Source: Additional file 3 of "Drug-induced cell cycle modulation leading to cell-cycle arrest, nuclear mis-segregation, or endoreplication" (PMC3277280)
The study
The authors made a new version of the fluorescent cell-cycle indicator Fucci, called Fucci2, put it stably into cultured cell lines, and used population cytometry and time-lapse imaging to examine how anticancer drugs affect the cell cycle.

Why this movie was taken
It is the no-drug reference for NMuMG (normal murine mammary gland) cells; the frame label reads "NMuMG/Fucci2 0 uM etoposide". Live cells on a glass-bottom dish were filmed with an LCV100 microscope (40x objective). Grey is DIC. mCherry-hCdt1(30/120), a nuclear marker of G1, is the red signal, which looks magenta here; mVenus-hGem(1/110), a nuclear marker of S/G2/M, is green. Both may be present at the G1/S transition. The picture appears to be six tiles (two columns, three rows); whether they are adjoining fields is not stated. One image every 22.5 min, about 50 h in total; the printed clock appears to end as days:hours:minutes. No scale bar.

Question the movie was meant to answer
Without drug, how do the nuclear colours of individual cells, and the cell population, behave over time?

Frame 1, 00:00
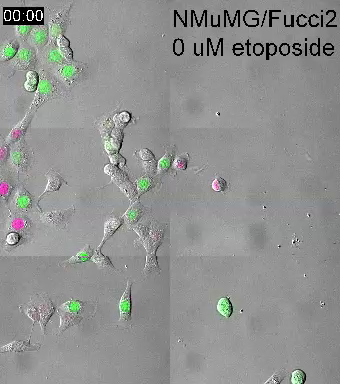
These NMuMG mammary epithelial cells carry two reporters that show which ubiquitin ligase is active. From other work, SCF-Skp2 destroys the Cdt1 fragment during S, G2 and M, so mCherry-hCdt1 builds up in G1 nuclei. APC/C destroys the geminin fragment from late mitosis through G1, so mVenus-hGem marks S/G2/M. A cycling nucleus should therefore gain mCherry, briefly hold both at G1/S, keep mVenus until division, then go dark as its daughters begin G1. Without etoposide, a topoisomerase II poison, the movie tests how regularly cells repeat this sequence and how fast they multiply.

The population starts sparse and unsynchronised, with small groups, stretched cells joined by thin processes, and much free substrate. Most labelled nuclei hold mVenus, including nearly all those in the upper cluster, while a handful hold mCherry, so G1 and S/G2/M cells coexist as neighbours. Many cells show neither marker; they may be in early G1, before mCherry accumulates, or may express the reporters weakly. Two isolated rounded cells have mVenus throughout the cell body, which suggests mitosis after nuclear envelope breakdown, though poor spreading could look similar. The unlabelled rounded doublets could be new daughters or loosely attached cells; one frame cannot decide.

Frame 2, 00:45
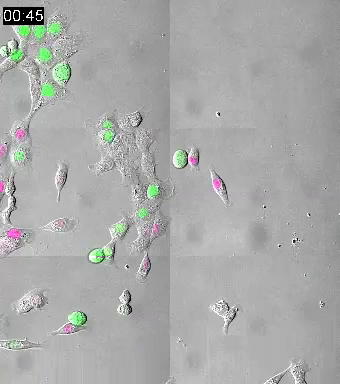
Several cells pass through mitotic exit in this interval while others enter mitosis. The isolated rounded mVenus cell is now a pair of touching, unlabelled cells starting to spread, and the spindle-shaped mVenus cell has become a rounded, unlabelled doublet. This fits APC/C switching on and clearing the geminin fragment as cells divide. It also supports mitosis, rather than poor spreading, for that first rounded cell.

At least four other cells, including one in the upper cluster and one beside an mCherry neighbour, have rounded up with mVenus filling the cell body, as expected once the nuclear envelope opens and the reporter escapes.

The initial unlabelled doublets and the central chain have largely flattened, so many were probably recent daughters re-adhering. Faint mCherry now appears in several previously dark nuclei, consistent with Cdt1 reporter building up in G1. A few others gain weak mVenus, perhaps early in S phase. The isolated mCherry cell has elongated without losing its marker, so it was not mitotic.

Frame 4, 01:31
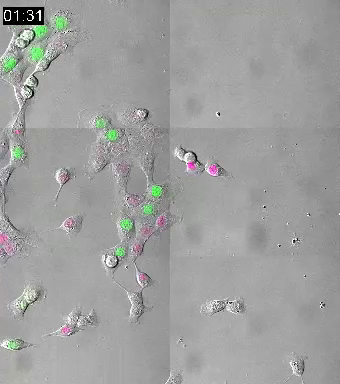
All four cells that had rounded up with mVenus throughout have now divided, and their daughters lack visible mVenus. Each went from bright to dark within one 22.5-min sampling step, as expected if APC/C destroys the geminin fragment rapidly at mitotic exit.

Two more cells in the upper cluster followed. One went from a flat cell with nuclear mVenus, through release into the cell body, to an unlabelled doublet in about 45 min, so entry into and exit from mitosis are both quick.

Re-spreading varies: the daughters beside the lower mCherry spindle cell have flattened, while those beside the isolated mCherry cells remain round. These newest daughters show no clear mCherry yet. Older dark cells in the central chain are gaining it faintly, so the Cdt1 reporter recovers more slowly than geminin is lost, probably limited by synthesis and mCherry maturation.

One isolated mCherry cell briefly rounded and moved toward its neighbours without losing its marker, suggesting G1 motility rather than division.

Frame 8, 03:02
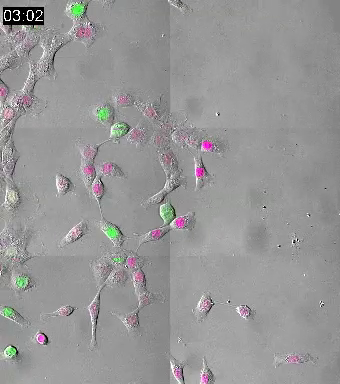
The population is shifting toward G1 as its S/G2/M cells divide. In the upper cluster, several mVenus cells rounded and at least one passed through a dimming doublet, leaving mostly dark or faintly mCherry cells. On the right of the central patch, an mVenus cell divided, and its daughters flattened and stretched apart within 45 min. Its mVenus neighbour and another at the top of the patch are now rounding with reporter throughout the cell body, so both are probably entering mitosis.

Recent daughters, including the isolated pair and those beside the isolated mCherry cells, now show faint nuclear mCherry, roughly 1–2 h after division. This supports slow Cdt1-reporter recovery.

Other cells are leaving G1: the paired cells at lower left went from weak, diffuse signal to bright nuclear mVenus almost together, as sisters might on entering S. Nearby mCherry cells have faded to a pale mixed signal, possibly G1/S.

The central patch is also opening into a ring as cells migrate, keeping contact through thin processes.

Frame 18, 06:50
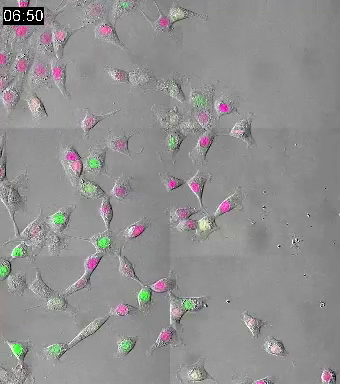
The population is now moving through G1 and back into S phase while its remaining G2/M cells divide. The upper cluster, mostly dark or faint after its divisions, now shows strong nuclear mCherry, so the Cdt1 reporter keeps building up for several hours after mitosis.

Other cells cross G1/S. Two isolated, weakly mCherry-positive cells left of the central ring passed through a pale mixed signal to clear nuclear mVenus within about 2 h and have kept it. SCF-Skp2 probably began destroying the Cdt1 fragment while APC/C inactivation let geminin accumulate. A cell in the right-hand group now has a similar pale overlap, and weak mVenus is appearing in the upper central patch.

Mitoses continue. A flat mVenus cell at the top of the ring rounded, became a dark doublet, and its daughters spread, all within about 2 h; another divided at left near 06:00. Migration has broken the ring and carried cells into free substrate.

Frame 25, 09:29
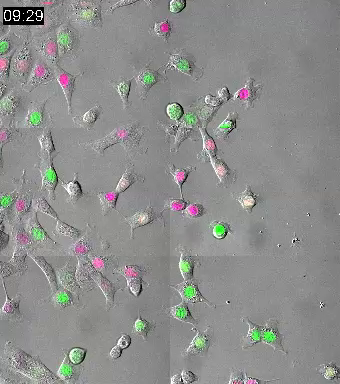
The population is now crossing G1/S and dividing at the same time, so cells leave both ends of S/G2/M. An mCherry cell beside the lower mVenus group turned pale around 08:44 and clearly mVenus-positive by 09:29. The two isolated cells at lower right switched together, losing visible mCherry by about 07:13 and holding clear mVenus by 07:58. They are not sisters: each appears to descend from a different isolated rounded cell that divided between 00:00 and 00:45, so they share an age. The true sister of one, now in the lower mVenus chain, switched about 1.5 h earlier, so even sisters need not cross in step. The pale phase lasts about 1-2 h, probably while geminin accumulates and SCF-Skp2 removes the Cdt1 fragment. Several upper-cluster nuclei have also gained mVenus.

Mitosis is faster: the ring's former hub cell went from flat with nuclear mVenus to a dark doublet between 07:35 and 07:58. Another rounded with mVenus throughout at 08:44, was a dark doublet by 09:07, and its daughters are now re-spreading.

One correction: weak mVenus in the upper central patch need not mean early S. One such cell rounded and divided by 09:29, so it was probably a low expressor already late in the cycle.

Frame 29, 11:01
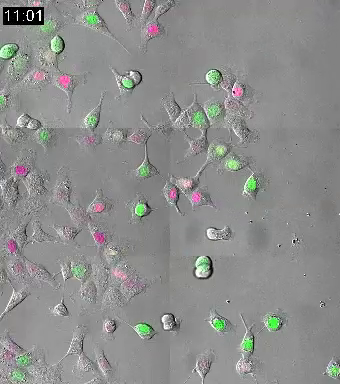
Dividing cells are leaving S/G2/M while another set exchanges mCherry for mVenus, so the population is renewing both markers. In the lower mVenus chain, the middle cell rounded with mVenus throughout by 09:52 and was a dark doublet by 10:15. The lowest went from nuclear mVenus to a dark doublet in that same step, while the third now appears rounded with diffuse mVenus, probably entering mitosis. The isolated cell nearby kept nuclear mVenus until 09:52, rounded by 10:15 and had dark daughters by 10:38. Loss of the geminin reporter thus stays tied to division, consistent with APC/C activation.

Four central cells that were pale or mCherry-positive became mVenus-positive over about 1.5 h, two of them strongly. Cdt1 reporter loss and geminin accumulation therefore overlap and are gradual, whereas mitotic loss is abrupt. This is the order expected at G1/S, although the overlap could extend well into S if the Cdt1 reporter is degraded slowly. The adjacent mCherry pair kept its marker, so neighbours are not synchronised.

One mCherry cell rounded at 10:38 and re-spread without dividing, again suggesting G1 motility.

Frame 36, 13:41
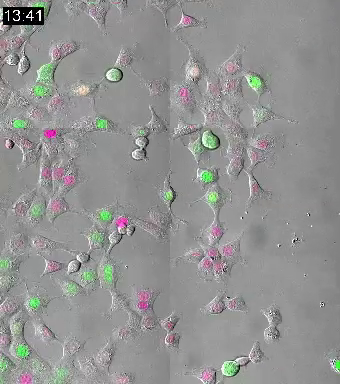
The right-hand population is turning over from G2/M into G1, and the first complete cycle can now be followed. Of the two daughters born to the isolated cell between 00:00 and 00:45, one divided by 10:15 in the lower chain and its sister divided at lower right at 12:09 or 12:32. Their cycles thus lasted about 9.5-10 h and 11.5-12.5 h, with visible mVenus for only the last 4-5 h.

Other divisions follow: the rounded mVenus cell at the upper right and its flat neighbour were dark doublets by 11:24, a cell at the right edge of the patch divided by 11:46, and another released mVenus at 13:18 and was a doublet by 13:41. Two cells now rounded with diffuse reporter probably follow. Lower-right daughters from 11:46 show faint mCherry, while those from about 12:32 are mostly dark. The compact group above them is almost entirely mCherry-positive, so it is in G1.

The central mCherry pair paled together by 12:32 and is now mVenus-positive; an upper-right cell did the same. Yet the cell that divided at the patch edge at 11:46 was brightly mCherry-positive at 08:21. Some cells must therefore still hold the Cdt1 reporter after S phase has begun, so paling is a loose marker of S entry.

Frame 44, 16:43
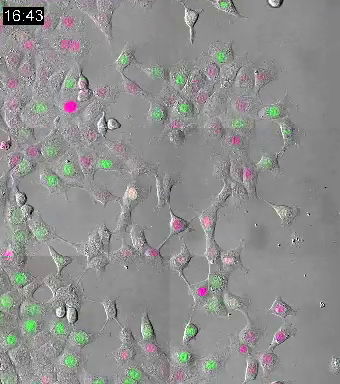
The population keeps renewing G1 by division while earlier G1 cells move into S. All three cells rounded with mVenus throughout at 13:41 have divided. Further mitoses follow in neighbouring pairs. In the lower left patch, one of two adjacent mVenus cells had rounded by 15:35 and was a dark doublet by 16:20, when its neighbour was rounded with diffuse mVenus; that neighbour divided by 16:43. Adjacent cells dividing within an hour may be sisters with similar cycle lengths. A nearby cell spread its reporter while still fairly flat, then was a dark doublet one step later, so nuclear envelope breakdown can precede full rounding.

The lower-right daughters of 11:46–12:32 are now clearly mCherry-positive, about 4 h into G1. The compact mCherry group above them has loosened into a network, and mVenus is appearing in some of its cells.

The adjacent mCherry pair at lower centre appears to have split: one cell paled and gained mVenus while its partner stayed in G1, so neighbours, even possible sisters, need not enter S together.

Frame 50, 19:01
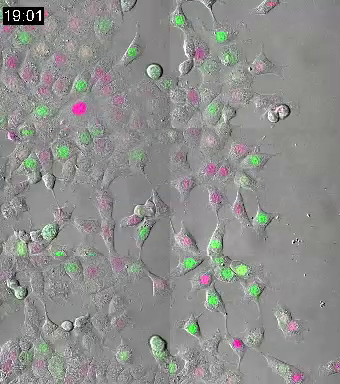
The lower-left mVenus patch is emptying into G1 through a burst of mitoses. One of its cells rounded with mVenus throughout by 17:06 and was a dark doublet by 17:29; others followed, including one rounded at 18:39 and divided by 19:01. A neighbour still had nuclear mVenus at 18:39 and is now a doublet with faint residual reporter, probably caught while APC/C is clearing it. Faint mCherry is returning in parts of the patch. At upper right, an mVenus cell rounded at 18:39 has also divided.

S entry continues in the lower-right chain: two mCherry cells paled around 17:06–17:29 and have become mVenus-positive, one still mixed, while an adjacent mCherry cell stays in G1.

The pale central cell gained mVenus, rounded by 18:39 and appears to be a doublet now. Just over 2 h is too short for normal S and G2, so a pale signal does not always mean G1/S; this cell may have cleared its Cdt1 reporter late.

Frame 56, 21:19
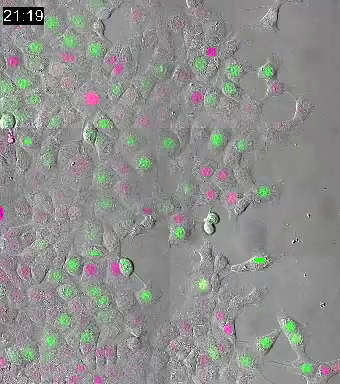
The two ends of S/G2/M are both busy. Along the lower-right chain, at least six mVenus cells divide in about 2 h: one becomes a dark doublet by 19:24, two round up by 19:47 and are doublets by 20:10, others follow at 20:33 and 20:56, and the bright upper cell rounds at 20:56 and divides by 21:19. Such clustering in time suggests many are close relatives still loosely in step.

The chain's remaining mCherry cell, bright at 19:01, pales from about 19:47 and is mVenus-dominated now. Two weaker mCherry cells beside the central gap make the same switch by about 20:33. The exchange again takes 1-1.5 h, but it could be G1/S or late Cdt1-reporter clearance within S/G2; how soon they divide will tell.

In the upper-left cluster, mainly mCherry-positive before, many cells now hold mVenus, a wave of S entry perhaps reflecting their earlier burst of mitoses. One cell with an unusually large, very bright mCherry nucleus is also changing: since 19:01 it has gradually paled toward a mixed signal, so it is probably cycling rather than arrested. Division and spreading are also closing the sheet's gaps.

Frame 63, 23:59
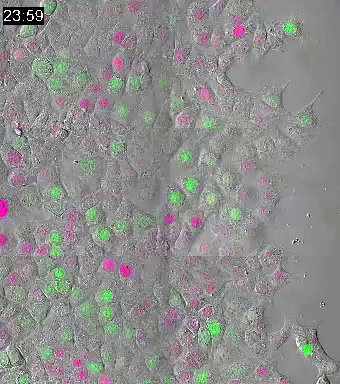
The most telling event is a division by the large mCherry cell. Its nucleus pales steadily to a mixed signal through 22:50, as expected if mVenus accumulates on top of a large mCherry load. By 23:13 it has rounded with both spread through its body, and by 23:36 two smaller mCherry nuclei lie in its place. It therefore kept its Cdt1 reporter into mitosis, and the daughters inherited it while losing geminin. Incomplete SCF-Skp2 degradation or very high expression could explain this; its size hints at extra DNA content. So mCherry alone does not prove G1 in every cell.

Other cells show the same overlap more mildly. The mixed cell below the gap released its reporter at 22:27 and was a doublet by 22:50, only about 3 h after it paled, and a weaker cell beside the gap divided by 23:36 after a similar delay. Four mCherry neighbours beside the central gap fade together from about 22:04, turn mixed by 23:36, and one is now clearly mVenus-positive. The bright mCherry pair at lower left keeps its marker.

Re-spreading daughters and migrating cells have largely filled the central gap, bringing the sheet closer to confluence.

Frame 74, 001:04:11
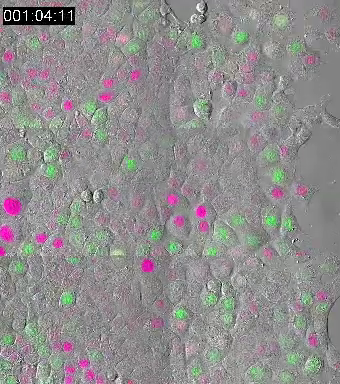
The sheet keeps renewing both ends of the cycle while closing over free substrate. In the bright mCherry pair at lower left, neighbours part ways: one pales from about 00:45, is almost colourless by 03:25 and is now mixed with mVenus, while the other stays strongly mCherry-positive. This change takes about 3.5 h, longer than the usual 1-1.5 h. It could be slow crossing of G1/S, but a large Cdt1 reporter load cleared only during S or G2 would look the same, as other bright cells have shown; a tile seam cuts this nucleus, so its intensity is uncertain. Elsewhere, two cells below the central mCherry pair gain mVenus between about 02:39 and 04:11, while two nearby cells build up mCherry, placing them deeper in G1.

Divisions continue: the isolated mVenus cell at lower right is a dark doublet by 00:45, and its upper-right counterpart has rounded with diffuse reporter by then. Around the central doublets, gaps open near 00:45 and again near 02:17-02:39, then close by 03:25, probably as mitotic rounding briefly loosens the sheet and daughters or neighbours re-spread.

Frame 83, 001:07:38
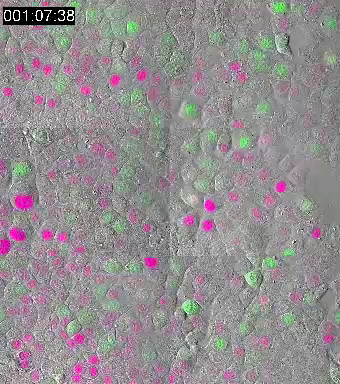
The sheet is shifting toward G1 as clustered S/G2/M cells divide. Right of the central mCherry group, flat mVenus cells spread their reporter at 04:34-05:20 and left flattened, dark cells by 06:06. Below and left of that group, rounded mVenus neighbours became several doublets between 06:29 and 06:52, and their daughters have since flattened. One was the seam-cut cell: it brightened in mVenus, spread it at 06:06 and was a raised doublet by 06:29, about 2 h after it still looked mixed. Its slow paling was therefore late Cdt1-reporter clearance, not G1/S. Faint mCherry now marks many small nuclei at lower left, mostly dark or mVenus-positive before. Higher density may also be lengthening G1, but these frames cannot show that.

One of four bright central mCherry cells has paled since about 05:20 and is still mixed, while three keep their marker. A cell near the free edge faded over the same hours and is now weakly mVenus-positive. Either could be entering S or, like the seam-cut cell, be nearer mitosis than it looks.

The giant left mCherry nucleus became indented and two-lobed without mitotic rounding, suggesting an abnormal or double nucleus. Spreading cells have filled most of the free substrate.

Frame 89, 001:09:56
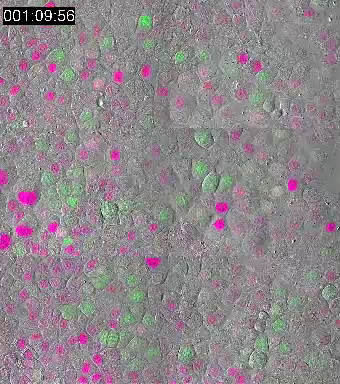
The sheet is still dividing briskly as it nears confluence, and two of those divisions settle what pale cells were doing. The mixed central cell rounded with diffuse, mostly mVenus signal by 08:47 and was a dark doublet by 09:10; the free-edge cell released mVenus at 09:10 and lost it by 09:33. Both were probably late in S/G2, not crossing G1/S, and had cleared an unusually persistent mCherry-hCdt1 load only near mitosis, perhaps because high expression outpaced SCF-Skp2.

Other mVenus neighbours followed the normal order. One spread its reporter at 08:01 and was a dark doublet by 08:24; another, above the central group, spread it at 09:10, left a raised, dark doublet by 09:33, and its daughters lie flat by 09:56. Two more are now rounding.

A second central mCherry cell has faded since about 08:47, as has a smaller one to its right. Either could be crossing G1/S or, like the first, clearing reporter late; whether it divides soon will tell. The giant left mCherry nucleus stays bilobed.

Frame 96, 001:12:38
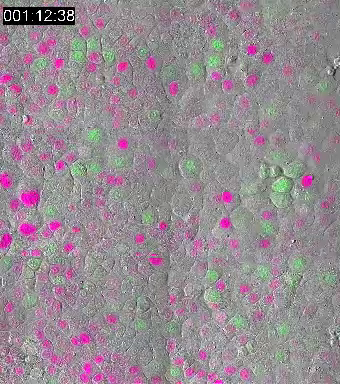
Cells near the centre and right are finishing S/G2/M in clusters, and several pale cells prove to have been close to mitosis. The second faded central mCherry cell released diffuse, mostly mVenus signal by 10:19, rounded up by 11:06 and was a dark doublet by 11:29; an mVenus neighbour beside it rounded at 10:43 and divided one step later. This favours late Cdt1-reporter clearance over G1/S, as in the first central cell. A pale cell near the isolated bright mCherry cell at right appears to repeat this: it was mVenus-positive by 11:29 and is now rounded with diffuse reporter, under 3 h after looking nearly colourless. A paler cell above it became mVenus-positive over about 1.5 h but has not divided, so it could be crossing G1/S.

Around the same right-hand mCherry cell, several flat mVenus cells rounded or divided between 12:15 and 12:38, leaving a raised clump with at least one dark doublet. They are probably relatives still loosely in step. Mitotic cells can therefore still round up in a nearly closed sheet. Meanwhile mCherry persists in many small nuclei at lower left and in the two remaining central cells.

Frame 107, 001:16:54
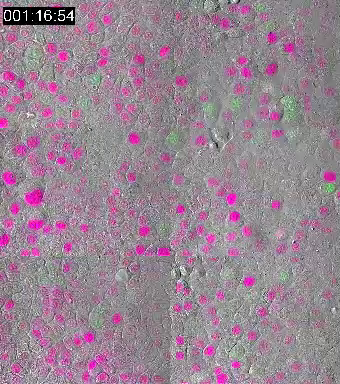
The nearly closed sheet is now emptying out of S/G2/M faster than cells re-enter S, so it is accumulating in G1. The raised clump beside the right-hand mCherry cell has finished dividing and lies flat and dark by 13:25. The upper-right mVenus pair and most of the upper-left mVenus group lose their marker between 13:25 and 14:34. A cell near the central mCherry pair spreads mVenus through its body at 14:11, with a doublet there by 14:34. Another at right keeps nuclear mVenus until 16:07 and has now spread it, probably entering mitosis.

Few mCherry cells turn mVenus in return, while mCherry strengthens in many small nuclei and persists in the bright central pair. This strengthens my tentative idea that crowding lengthens G1, probably through contact inhibition, for instance lower YAP activity and higher p27, which these reporters do not show. A clustered wave of divisions could also fill G1 temporarily; continued scarcity of S entry would favour arrest.

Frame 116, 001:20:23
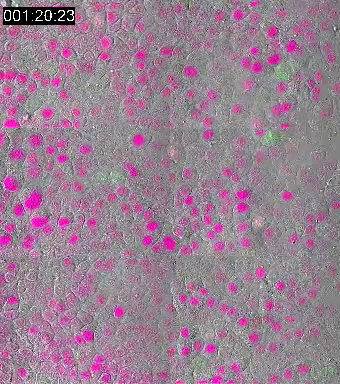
The sheet is draining further into G1: most of the few cells still in S/G2/M finish dividing, and few replace them. Below the central group, one mVenus cell held its reporter until 18:26 and had become a raised, dark rounded figure by 19:13. Its neighbour beside a bright mCherry nucleus followed, losing nuclear mVenus by 20:00. At upper right, several mVenus cells rounded and went dark between 17:40 and 18:26, while two others still hold their marker.

Meanwhile mCherry has built up in small nuclei across the right half, and the bright central pair stays in G1. This second interval of scarce S entry favours density-dependent G1 lengthening over a passing division wave, though permanent arrest is not shown.

Cycling has not stopped. A weak mVenus pair appeared left of centre by 19:13, perhaps entering S together. An mCherry cell right of the central pair has been pale since about 19:13, which could mean G1/S or late reporter clearance, as seen earlier.

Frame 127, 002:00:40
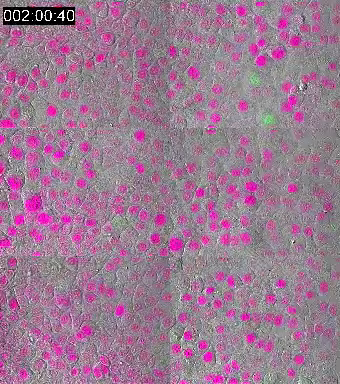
The sheet is settling into G1: mCherry now fills nearly every visible nucleus, while only two clear mVenus cells are left, at upper right, plus a few faint ones. That continues the trend I linked to crowding.

The last S/G2/M cells are mostly dividing. The two upper-right cells that still held mVenus at 20:23 were raised, dark doublets by 20:46. Similar doublets appear at upper left by 21:10, near the lower edge by 22:20 and in the lower-right area by 23:06. Correcting my last note, the weak mVenus pair was late in the cycle, not entering S: a doublet forms there by 21:10, and both lose their marker by 22:20.

The pale cell right of the central pair also favours late Cdt1-reporter clearance. It was mVenus-positive by 21:10, released the reporter by 22:20 and lost it by 23:06; another pale cell near the centre became a doublet over similar hours.

The two mVenus cells now at upper right are newcomers: each was pale or mCherry-positive around 21:33-23:06 and has turned mVenus since. Given these precedents, they may be nearing mitosis rather than starting S.

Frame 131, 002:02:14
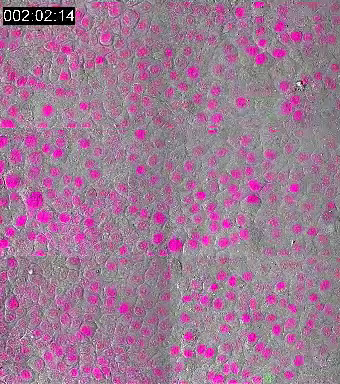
The sheet has almost run out of cells in S/G2/M: the last visible ones divide, and essentially no mCherry cell replaces them. Both upper-right mVenus cells lose their marker, supporting the view that they were nearing mitosis rather than starting S. The upper one is a raised, dark doublet by 01:27 and has flattened by 01:50. The lower one rounds with diffuse mVenus by 01:03 and keeps only a faint trace by 01:27, as expected during APC/C-driven clearance, though its daughters are hard to resolve. The faint mVenus cell left of centre forms a raised doublet by 01:03, and one at the right edge rounds by 01:27 and is a dark doublet at 01:50.

Flattening within a step or two shows that daughters still fit into the crowded sheet. One weak mVenus cell near the lower edge persists, either early in S or late in the cycle. Widespread, stable nuclear mCherry fits density-dependent arrest, probably by contact inhibition. In other work, confluent NMuMG/Fucci cells were bright for the Cdt1 reporter, diploid and Ki-67-negative, hence in G0, and cells at a scratch edge turned geminin-positive after 12-20 h [PMC3774768]. This movie does not test reversibility, and depleted medium could contribute.

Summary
NMuMG cells report their cycle through two opposed ubiquitin ligases. APC/C destroys the geminin fragment from late mitosis through G1, and SCF-Skp2 destroys the Cdt1 fragment in S/G2/M. At 00:00 the sparse population is mixed but biased, with about 16 mVenus and 6 mCherry nuclei. Dividing cells round, release mVenus as the nuclear envelope opens, and usually become dark doublets within one or two frames. Daughters flatten, regain faint mCherry in about 1-2 h, then exchange it for mVenus through a pale phase of about 1-2 h. Two sisters born before 00:45 divided again at 10:15 and at 12:09 or 12:32, giving cycles of about 9.5-10 h and 11.5-12.5 h with visible mVenus for the last 4-5 h.

Repeated divisions and migration build a sheet that is nearly closed by 001:09:56. Roughly 45-60 mVenus nuclei are visible from about 19:00 to 001:12, then about 28 at 001:15:21, 10 at 001:17:40 and one or two at the end, while mCherry fills nearly every visible nucleus. Because mVenus lasts hours, S entry must have begun falling before the mVenus count did. Density-dependent arrest, probably contact inhibition, fits best.

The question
Without drug, cells alternate between mCherry in G1 and mVenus in S/G2/M, losing mVenus abruptly at division. One family followed from birth to the next division shows the whole sequence (00:45, 10:15, 12:09-12:32). The population starts partly in step: visible mCherry nuclei rise from about 6 to 42 by 04:56 and fall to about 17 by 10:38, before the waves blur. It multiplies to a closed sheet and becomes almost uniformly mCherry-positive. Phase lengths are only partly answered: paling is a loose marker of S entry, since many pale cells divided 2-4 h later (11:46, 19:01, 22:50), and weak expression and crowding hide others. The cause of arrest is untested here. In other work, confluent NMuMG/Fucci cells were bright for the Cdt1 reporter, diploid and Ki-67-negative, and re-entered the cycle at a scratch edge [PMC3774768]. An undrugged HeLa/Fucci2 movie from the same study still shows both markers in a crowded field at 96 h, so long imaging need not by itself cause this state, though the cell line differs.

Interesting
1. Some bright mCherry cells keep the Cdt1 reporter to mitosis (23:13-23:36) or clear it only shortly before (001:06:06-06:29, 001:08:47-09:10). Reporter load may exceed SCF-Skp2 capacity, or S phase may have been abnormal. I am fairly sure of the persistence, not its cause. EdU pulses, DNA content, and clones of graded expression would test this.

2. Divisions continue for hours after the sheet nearly closes, while S entry fades. Crowding may block cells in G1 but let those already committed finish. Confidence is moderate. Refreshing medium, scratching the sheet, or imaging YAP, p27 and CDK2 activity would separate density from nutrient loss and show reversibility.

3. Neighbours often divide within an hour or two of each other (19:24-21:19, 001:12:15-12:38), yet the one sister pair followed gained mVenus about 1.5 h apart and divided about 2 h apart, while two apparently unrelated cells of the same age switched together. Relatives may inherit similar timing that a variable G1 erodes; in other cell types sisters' cycle lengths are similar [PMC7018508]. One pair proves little. Lineage tracking with more frequent frames, comparing sisters with unrelated neighbours, would test it.

